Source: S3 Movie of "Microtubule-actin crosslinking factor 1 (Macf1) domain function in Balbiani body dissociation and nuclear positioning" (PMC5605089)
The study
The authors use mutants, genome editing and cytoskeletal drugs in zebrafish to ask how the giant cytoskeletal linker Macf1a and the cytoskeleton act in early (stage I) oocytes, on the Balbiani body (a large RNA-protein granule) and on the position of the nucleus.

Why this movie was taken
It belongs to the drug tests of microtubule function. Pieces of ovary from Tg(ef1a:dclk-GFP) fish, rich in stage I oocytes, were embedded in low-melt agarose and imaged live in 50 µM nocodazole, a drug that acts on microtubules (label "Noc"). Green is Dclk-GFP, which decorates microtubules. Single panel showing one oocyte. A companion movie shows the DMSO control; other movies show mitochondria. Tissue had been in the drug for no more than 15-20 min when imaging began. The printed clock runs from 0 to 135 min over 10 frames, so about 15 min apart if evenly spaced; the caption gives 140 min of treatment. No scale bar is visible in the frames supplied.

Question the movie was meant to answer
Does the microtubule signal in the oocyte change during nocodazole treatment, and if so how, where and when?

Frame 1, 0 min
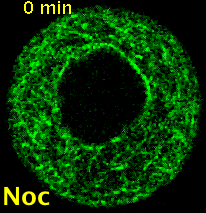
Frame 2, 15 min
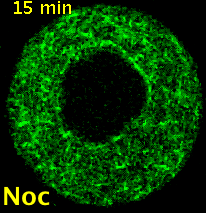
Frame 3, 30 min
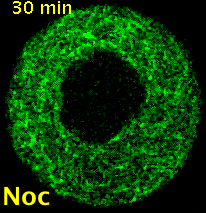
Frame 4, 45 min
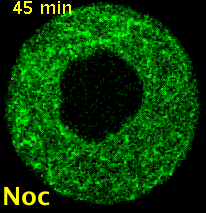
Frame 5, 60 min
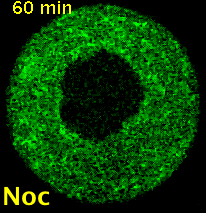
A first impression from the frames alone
Dclk-GFP-channel signal builds up inside the nucleus as the microtubule array is lost. The nucleus is almost black at 0 min and clearly speckled by 120-135 min. The notes measured a rise at every step, from about 3% to about 30% of the cytoplasmic level (displayed values), while the space outside the cell stays dark. The rise continues after cytoplasmic texture levels off at about 60 min, so entry seems to lag behind release from polymer. A likely reading is that microtubules normally hold the reporter in the cytoplasm and freed reporter slowly passes the nuclear pores. Other possibilities are a leakier nuclear envelope, a cleaved GFP fragment, drug or stress autofluorescence, or out-of-focus light. If endogenous Dclk behaves the same way, microtubule loss could change its nuclear availability, but that is a guess.

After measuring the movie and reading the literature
Microtubule reporter seeps into nucleus under nocodazole
In one zebrafish egg precursor cell treated with a drug that dissolves microtubules, green signal from the microtubule marker slowly appeared inside the nucleus, possibly because the marker was no longer held outside; the cause was not tested.

The tests that would settle the cause are missing: there is no second treated oocyte, non-transgenic control, raw intensity, z-stack, bleaching, inert tracer or blot. What follows rests on one nocodazole oocyte and one DMSO oocyte.

Stage I zebrafish oocytes have a large nucleus in a dense microtubule network, lit here by Dclk-GFP. In nocodazole the network dissolves into even cytoplasmic green within about an hour. Meanwhile the nucleus, black at first, gains faint green.

That rise is seen in 1 of 1 treated oocyte: 2.1 to 30.6 in displayed units, upward at every frame, while cytoplasm peaks at 103 and ends at 93 and the outside stays near zero. In 1 of 1 DMSO oocyte the nucleus stays at 2.7-4.3, mostly near the rim.

The late signal is level from edge to centre, and one lobe stays darker than the rest in frames 4-10. Stray light alone should not leave such a gap. Movie S4 is probably the same oocyte in red, turned 90 degrees, though the match wins by a narrow margin. Its mitochondria stay recognisable and its nucleus stays at or below 1.4% of cytoplasm.

Some measurements cut the other way. The lobe was chosen after the fact and brightens too, by about a third of the central rise. Red in the S4 nucleus rises slightly, the mitochondrial match weakens in the last three frames, and the nuclear outline shrinks 13%. Some haze is therefore possible. At 0 min 89% of nuclear pixels are clipped, so the fold change is unknown; a simple noise model puts the fastest rise before 75 min, so the reported lag behind microtubule loss is not established.

Release from microtubules followed by nuclear entry remains the best reading, about 70%. Whether intact Dclk-GFP or a fragment enters, and by pores or a leaky envelope, is untested.

The paper's text does not mention it. Fig 4M' shows faint specks, probably in this same cell; Fig 4O and 4Q, different assays, show nothing clear. The principle is known: nocodazole sends microtubule-held TBC1D3 into the nucleus, and doublecortin-family proteins or fragments can be nuclear. What is left as new is a single-oocyte time course, useful mainly as a caution when Dclk-GFP is read after microtubule loss.

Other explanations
(1) Out-of-focus or scattered light, about 15%. For: nuclear outline shrinks 13%, the dark lobe itself brightens, late S4 match weakens. Against: DMSO outline shrinks about 15% with no such rise, flat profile, lobe contrast, little red haze.
(2) Drug or stress autofluorescence, about 8%: no non-transgenic control; the lobe does not exclude it.
(3) New reporter synthesis, about 4%: untested.
(4) Gain or offset change, about 3%: outside stays black and cytoplasm does not follow; clipping does distort size and timing.
Within the main 70%: identity may be a cleaved or free-GFP fragment (about 25% overall; DCLK cleavage and nuclear fragments are reported in a review; the GFP position in this transgene was not established), and the route may be a leakier envelope (about 10-15% overall; the boundary stays sharp and the nucleus stays at about a third of cytoplasm, checks, but there is no inert tracer).

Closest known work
Nearest opened: PMC3979746. Same: an EGFP-tagged microtubule-bound protein, TBC1D3, leaves filaments and appears in the nucleus after 2 h nocodazole; it also cites c-myc, MIZ-1 and SOX9 as microtubule-sequestered. Different: protein, human cell line, endpoint. Left as new: a time course for Dclk-GFP in one live fish oocyte.
PMC10046695 (opened in passages): review; cleaved DCLK1 kinase fragment goes to the nucleus; its reference list names Nagamine 2014, 'Nuclear Translocation of Doublecortin-like Protein Kinase...', which I could not find or open and which may reduce the novelty further.
PMC7017634 (opened in passages): DCX enters glioma nuclei through Ran/importin and an NLS; no nocodazole in passages read.
PMC8904445 (opened in passages): dclk2-GFP zebrafish yolk with nocodazole; no nuclear entry in passages read.
PMC6451007 (opened in passages): tubulin is exported by CRM1.
PMC8352597 (opened, no match for nuclear terms).

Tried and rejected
Gain or offset change; edge blur alone (flat profile); first DMSO measurement contaminated by the letter N gave 25-34, redone with the letter masked; large z-drift made unlikely but small drift not excluded; the 3% to 30% fold change and the lag after 60 min, both sensitive to clipping; S4 or Fig 4M' as an independent repeat (probably the same cell).

